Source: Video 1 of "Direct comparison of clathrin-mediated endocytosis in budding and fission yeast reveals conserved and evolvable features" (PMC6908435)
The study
The authors film fluorescently tagged endocytic proteins in living budding yeast and fission yeast, compare their numbers and dynamics at endocytic sites, and test how proteins that activate the Arp2/3 complex contribute to actin assembly there.

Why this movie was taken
It shows fission yeast (S. pombe) with full-length Wsp1, as the reference for a mutant whose Wsp1 lacks the CA motif that binds and activates the Arp2/3 complex. Wsp1, the fission yeast WASp, is tagged with mEGFP (green); the actin filament crosslinker fimbrin, Fim1, is tagged with mCherry (red) and marks the actin network at endocytic sites. The colours are inferred from the tags; overlap looks yellow. Single two-colour panel, wide-field fluorescence at the equatorial plane of the cells, at room temperature. Each image pair took 136 ms; frames are 548 ms apart, 84 frames, with a printed clock from 0 to 45 s. No scale bar is visible in the frames seen; the camera's effective pixel size was 65 nm, but the movie may have been rescaled.

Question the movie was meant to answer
When and where do Wsp1 and Fim1 appear, relative to each other, and how do their signals behave over time in cells with full-length Wsp1?

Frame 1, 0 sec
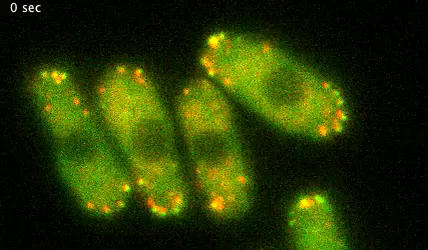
Each fission yeast cell is a walled rod that grows at its ends and internalises membrane there by clathrin-mediated endocytosis. In other work, coat proteins at a site recruit Wsp1, whose C-terminal VCA region binds actin and, through its CA motif, activates the Arp2/3 complex. Branched filaments then grow, fimbrin crosslinks them, and the network helps drive the membrane inward against high turgor before disassembling, with the actin phase lasting roughly 20 seconds. Wsp1 therefore reports the nucleation machinery and Fim1 the network it helps build. This is the full-length reference for asking what is lost without CA, given that type I myosin can also activate Arp2/3.

The cells appear to be in interphase: patches crowd the tips, a few sit along the sides, and none form a band at the middle. Both proteins also have a diffuse cytoplasmic pool, low in the central region where the nucleus probably lies. Patches range from mostly Wsp1 through mixed to mostly Fim1, suggesting unsynchronised sites at different stages, although one frame cannot give their order. At some tips Wsp1 lies at the cell edge with Fim1 slightly inward, as expected if the activator stays near the membrane, but channel misalignment or neighbouring patches could mimic this.

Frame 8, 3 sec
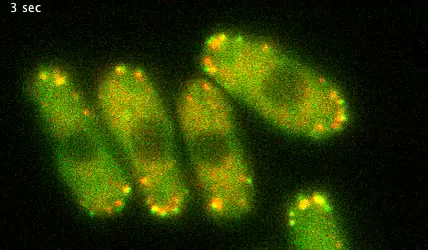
Individual endocytic sites now reveal an order: Wsp1 is lost while the Fim1-marked actin network persists. On the side of the second cell near its lower tip, a patch carrying both proteins becomes mostly Fim1 within about 3 s, and a Wsp1-rich patch at the first cell's lower tip shifts the same way. The fading Wsp1 at the first of these sites also shifts inward by roughly 0.2 µm, so it does not simply stay behind at the membrane. This fits nucleators being shed as the site starts to internalise, with the remainder carried along, while fimbrin continues to crosslink filaments already made. Overlapping neighbours could contribute.

Other sites show the ends of the cycle. Several Fim1-dominated patches, such as those along the first cell's upper sides, fade, probably through network disassembly or by leaving the focal plane. A Fim1-rich patch in the third cell shifts slightly inward before it dims, consistent with release of a vesicle carrying its actin coat. At about 2 s a new Wsp1 spot appears at the cell edge just outside that patch, and another arises on the edge of the upper right cell, suggesting new sites with little crosslinked actin yet.

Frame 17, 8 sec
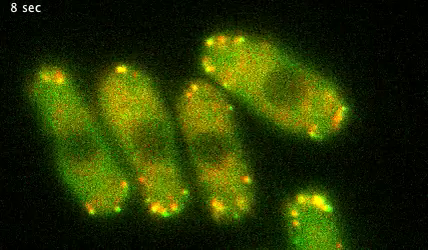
Endocytic sites now show the first half of the cycle: Wsp1 assembles first, and the Fim1-marked network builds at the same place within seconds. On the third cell's side near its lower tip, the Wsp1-rich spot at the edge begins to gain Fim1 at about 5 s. By 8 s it is a Fim1-dominated patch, with residual Wsp1 on its outer side. The likely reading is that Wsp1 accumulates until Arp2/3 branching takes off, and fimbrin then binds the new filaments, though this movie alone cannot show that Wsp1 causes it.

Two Wsp1-rich sites on the flank of the partly visible cell also gain Fim1, and by 8 s both proteins are shifting inward while Wsp1 dims, so some activator seems to travel with the network. On this flank, which faces the opposite way to the third cell's, Fim1 does not lie inside Wsp1. A small fixed offset between the channels therefore exaggerates the separation seen on the third cell, and the true gap between the proteins is smaller.

Initiation continues: small Wsp1 spots with little Fim1 appear from about 6 s on the third cell's upper side and the neighbouring cell's facing flank.

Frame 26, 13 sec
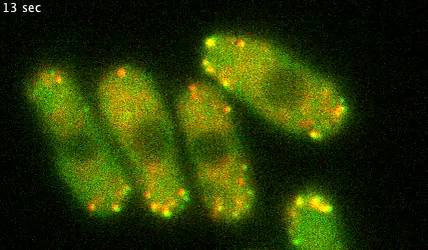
Single endocytic sites can now be followed from Wsp1 arrival to fading of the Fim1 network. The small Wsp1 spot on the third cell's upper side gains Fim1 on its inner face, and by 13 s Fim1 dominates slightly deeper in the cell. From its appearance near 6 s, that handover took roughly 7 s, consistent with Wsp1 accumulating before branched actin grows enough to bind much fimbrin.

The older site on the same cell's lower side shows the later phase. From about 9 s its Fim1 patch moves inward, and the remaining Wsp1 shifts in the same direction while fading, to be gone by about 12 s; the Fim1 patch then dims. Loss of the activator therefore overlaps the start of inward movement here. This probably reflects a vesicle leaving the membrane and losing its actin coat, though focus drift could add to the fading.

Patches at the second cell's upper tip and on the upper right cell's upper edge likewise lose Wsp1 and shift inward. Meanwhile, faint new Wsp1 spots appear along the third cell's lower flank, so initiation is replacing finished sites.

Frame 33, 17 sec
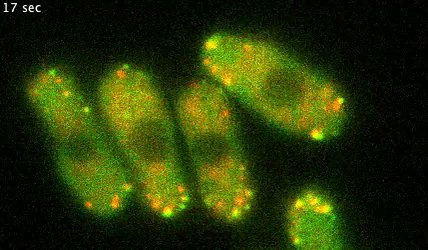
Sites in different cells now go through the same Wsp1-to-Fim1 handover, so the order looks like a general feature of these patches. On the third cell's lower flank, the faint Wsp1 spots seen at 13 s gain Fim1 within about 2–4 s. The uppermost then becomes a weak, mostly Fim1 spot, suggesting that not every site builds an equally large network.

The followed site on this cell's upper side has lost its visible Wsp1. Its Fim1 patch shifts slightly deeper and dims by 17 s, about 11 s after Wsp1 appeared, consistent with internalisation and the start of actin disassembly. Patches at the upper right cell's left tip and the first cell's lower tip also become Fim1-dominated and extend or move inward.

A bright site on the upper right cell's lower edge keeps both proteins throughout, with Wsp1 outermost; it may be several overlapping sites. New Wsp1 spots at the upper tips of the first and second cells show that initiation continues there.

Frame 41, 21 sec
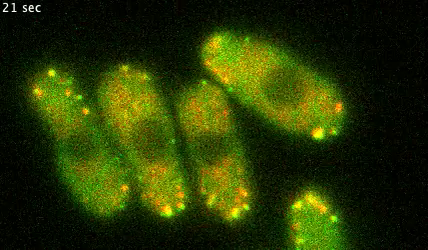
Endocytic sites repeat the handover in parallel, and some of the networks they built earlier finish disassembling. On the first cell's flank near its lower tip, a mixed patch becomes mostly Fim1 by about 19 s and then sits slightly farther inward. Two sites on its upper side make the same switch. The Fim1 patches at that cell's lower pole vanish, as does the one at the second cell's upper tip, probably as crosslinked filaments disassemble.

The followed site on the third cell's upper side keeps a faint Fim1 remnant about 15 s after Wsp1 appeared, so network loss is gradual and outlasts visible Wsp1 by several seconds.

New Wsp1 spots with little Fim1 arise at the upper tips of the second and third cells and on the upper right cell's edges. One appears on the second cell's flank beside the nucleus, so initiation favours the tips but is not confined to them. At the first cell's upper tip, a faint Wsp1 spot brightens and gains Fim1.

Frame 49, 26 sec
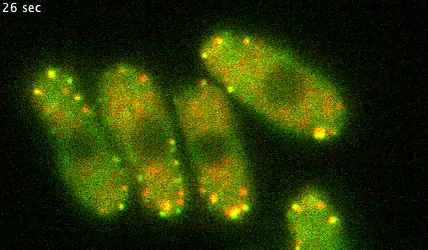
The site on the second cell's flank beside the nucleus shows the handover against a dark background. Its Wsp1 spot, faint at 21 s, brightens by about 23 s, and Fim1 appears by about 25 s while Wsp1 is still at the edge. Fim1 lies slightly to the cytoplasmic side, although about half of the visible gap is channel misalignment on flanks facing this way. The remainder fits activators near the membrane with crosslinked branches building just inside them. A dimmer Wsp1 spot just below stays nearly free of Fim1, so the neighbours are not synchronised.

The pace also differs between sites. The spot on the shoulder of the second cell's upper tip is Fim1-dominated by 26 s, whereas one on the upper right cell's lower edge, visible just as early, brightens but remains Wsp1-rich. Local Wsp1 build-up probably sets part of this timing.

Fim1 patches at that cell's right tip and along its left end fade, consistent with disassembly, while new Wsp1 spots arise on the first cell's flanks and lower tip. The upper right cell's bright lower-edge patch still holds both proteins after 26 s, favouring a cluster of overlapping sites over one long event.

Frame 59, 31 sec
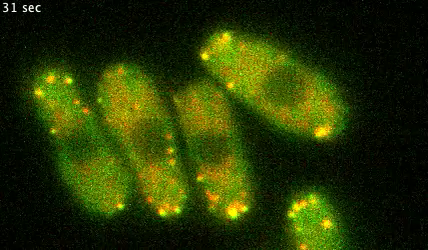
A row of neighbouring endocytic sites on the second cell's flank now passes through the handover one after another, so each site appears to run its own clock. The first to start loses about half its Wsp1 by 30 s and is almost free of it at 31 s. Its Fim1 patch peaks near 28–29 s, then shifts slightly inward and begins to dim, some 10 s after Wsp1 appeared. The dimmer spot just below it brightens in Wsp1 to about 31 s and has gained Fim1, as has a newer Wsp1 spot farther toward the lower tip.

Pace and duration vary. The slower site on the upper right cell's lower edge gains Fim1 by about 27 s, some 5 s after it appeared, and is losing Wsp1 by 31 s. A site on the first cell's lower flank that gathered relatively little Wsp1 still builds a clear but brief Fim1 patch, which peaks near 29 s and is almost gone by 31 s. Differences in Wsp1 build-up or Arp2/3 activation could explain this, though small sites may also leave focus sooner.

At the third cell's upper tip, Fim1 stretches inward and vanishes within 2–3 s, probably through vesicle release and disassembly. New Wsp1 spots on the first and third cells' flanks sustain initiation.

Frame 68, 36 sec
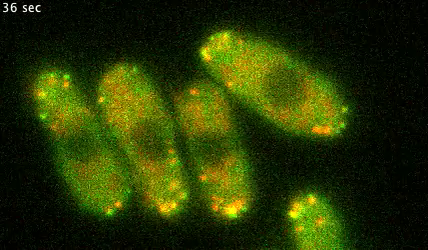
The endocytic sites in the row beside the second cell's nucleus now reach the late phase: the first is reduced to a faint Fim1 remnant, and the two below have lost most visible Wsp1 by about 33 s while their Fim1 persists. Their networks thus outlast most of their activator, as at earlier sites. On the third cell's flank facing them, a mixed patch becomes Fim1-dominated more slowly, by about 36 s. It shifts inward meanwhile, with a trace of Wsp1 moving along with it.

The upper right cell's long-lived lower-edge patch finally becomes mostly Fim1 and is elongated along the membrane, which supports a cluster of sites whose Wsp1 phases overlapped. New Wsp1 spots arise beside it at the tip. At the first cell's lower tip, one site switches to Fim1 while a new Wsp1 spot appears next to it and then gains Fim1, so adjacent membrane need not wait for disassembly.

One Fim1 patch near the third cell's upper tip brightens at about 35 s with only a trace of Wsp1, which appears at the same time rather than earlier. It probably moved into focus from the cell's upper or lower surface, though an early Wsp1 signal too weak to detect is possible.

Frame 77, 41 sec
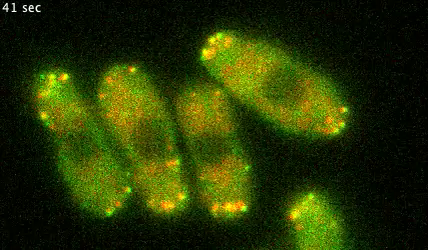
A site at the bottom of the row on the second cell's flank starts again where an earlier one has just finished. Wsp1 rebuilds at the cell edge from about 37 s, beside the Fim1 patch left by the earlier site. Fim1 then brightens there, so that by 40–41 s a Fim1-rich tail points into the cytoplasm while Wsp1 sits at its outer end. This could be a network elongating away from activators at the membrane, but the inner part may be the older site's Fim1, so a new patch joined to a remnant is as likely. The Fim1 remnant above it continues to fade, as does the third cell's facing patch.

Wsp1 spots present at 36 s gain Fim1 on both sides of the first cell, on the second cell's lower flank and at the upper right cell's right tip. That cell's elongated lower-edge Fim1 patch breaks into dimmer pieces, some deeper in the cell, consistent with a cluster disassembling. A new Wsp1 spot appears on the third cell's outer flank at about 40 s.

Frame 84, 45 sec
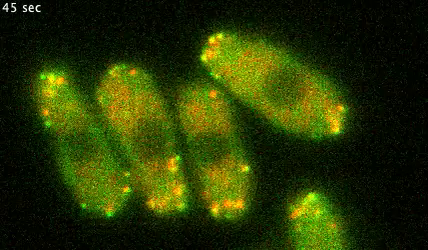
The endocytic machinery ends the movie still in steady turnover, with older sites handing over from Wsp1 to Fim1 while new ones start. The Wsp1 spot that appeared on the third cell's outer flank near 40 s has gained Fim1 on its cytoplasmic side by 44–45 s, and a site on the first cell's lower flank does the same. On the first cell's opposite flank, a mixed patch becomes mostly Fim1 and shifts inward, as does one on the second cell's lower flank.

In the row on the second cell's flank, the Fim1 tail becomes a broader patch set back from the edge, with Wsp1 inside it as well as at its outer end, probably from overlapping sites. At the third cell's upper tip, Fim1 brightens and moves inward with little Wsp1 left.

New Wsp1 spots arise on both of the first cell's flanks, near its lower tip and on the upper right cell's lower flank. Across the movie, Wsp1 typically rises 1–5 s before Fim1, starts slightly nearer the membrane, and often shifts inward while it fades. That gives a reference for Wsp1 lacking CA.

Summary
Fission yeast internalise membrane at short-lived sites where Wsp1 helps activate Arp2/3 and Fim1 crosslinks the resulting actin branches. In this movie, Wsp1 usually gathers first at the cell edge and Fim1 joins a few seconds later. Wsp1 then fades, often shifting inward as it goes, while Fim1 persists, moves deeper and dims. On the third cell's upper side, Wsp1 appeared near 6 s, Fim1 dominated by 13 s, the patch had moved deeper by 17 s, and a faint remnant remained at 21 s. On the second cell's flank beside the nucleus, the same handover ran from about 21 to 31 s, and neighbouring sites followed on their own schedules; one position started again from about 37 s. New sites kept replacing old ones to 45 s, mainly near the tips, so patch numbers looked steady while each site was transient. Vesicle release is inferred from the inward movement, because no membrane or cargo was labelled.

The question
Wsp1 appears at the cell edge before Fim1. At the 16 clearest sites its rise to half-maximum led that of Fim1 by 1–5 s (median about 2.5 s), and its peak typically came about 2 s earlier. Other work also puts the Wsp1 peak about 2 s before the actin peak, with Wsp1 leaving as the patch begins to internalise (PMC7707826). Fim1 outlasted Wsp1 by about 2–10 s, moved inward and disappeared. Wsp1 did not simply fade in place: at 16 of 18 followed sites it shifted inward while fading, commonly by 0.1–0.2 µm if one pixel is 65 nm, and Fim1 often moved farther. Fim1 lies slightly inside Wsp1, but a fixed channel offset of similar size exaggerates the gap on some flanks and hides it on opposite ones; the corrected difference is only about 50 nm. The order is clear; protein number is not, because display brightness seems to be held constant against bleaching, crowded tips overlap and sites leave focus. The movie cannot show what CA contributes without the mutant.

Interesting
1. The second and third cells hold more Wsp1 patches at their lower tips than at their upper tips (on average about 3 against 1, and 3 against fewer than 1, in roughly 90% of frames), while the first and upper right cells use both. The former may be growing from one end. Confidence is moderate, since 45 s is short and only one plane is seen. Wall staining and longer imaging of tip extension would test this.

2. Sites start repeatedly beside one another on the second cell's flank (21–45 s) and at the upper right cell's lower edge. Membrane or coat remnants might favour reinitiation. Confidence is low, because chance clustering is possible. Spatial statistics across many cells, with a coat marker, would test this.

3. Some Wsp1 travels inward with the network, while Wsp1-to-Fim1 delay and patch lifetime vary between sites within one cell. Part of the Wsp1 may ride on the invaginating membrane or coat, and local Wsp1 build-up, type I myosin or membrane load could set the pace. Confidence is moderate for the movement and variation and low for the causes. Tracking calibrated, registered signals of Wsp1, myosin, Fim1 and a coat marker would test this.

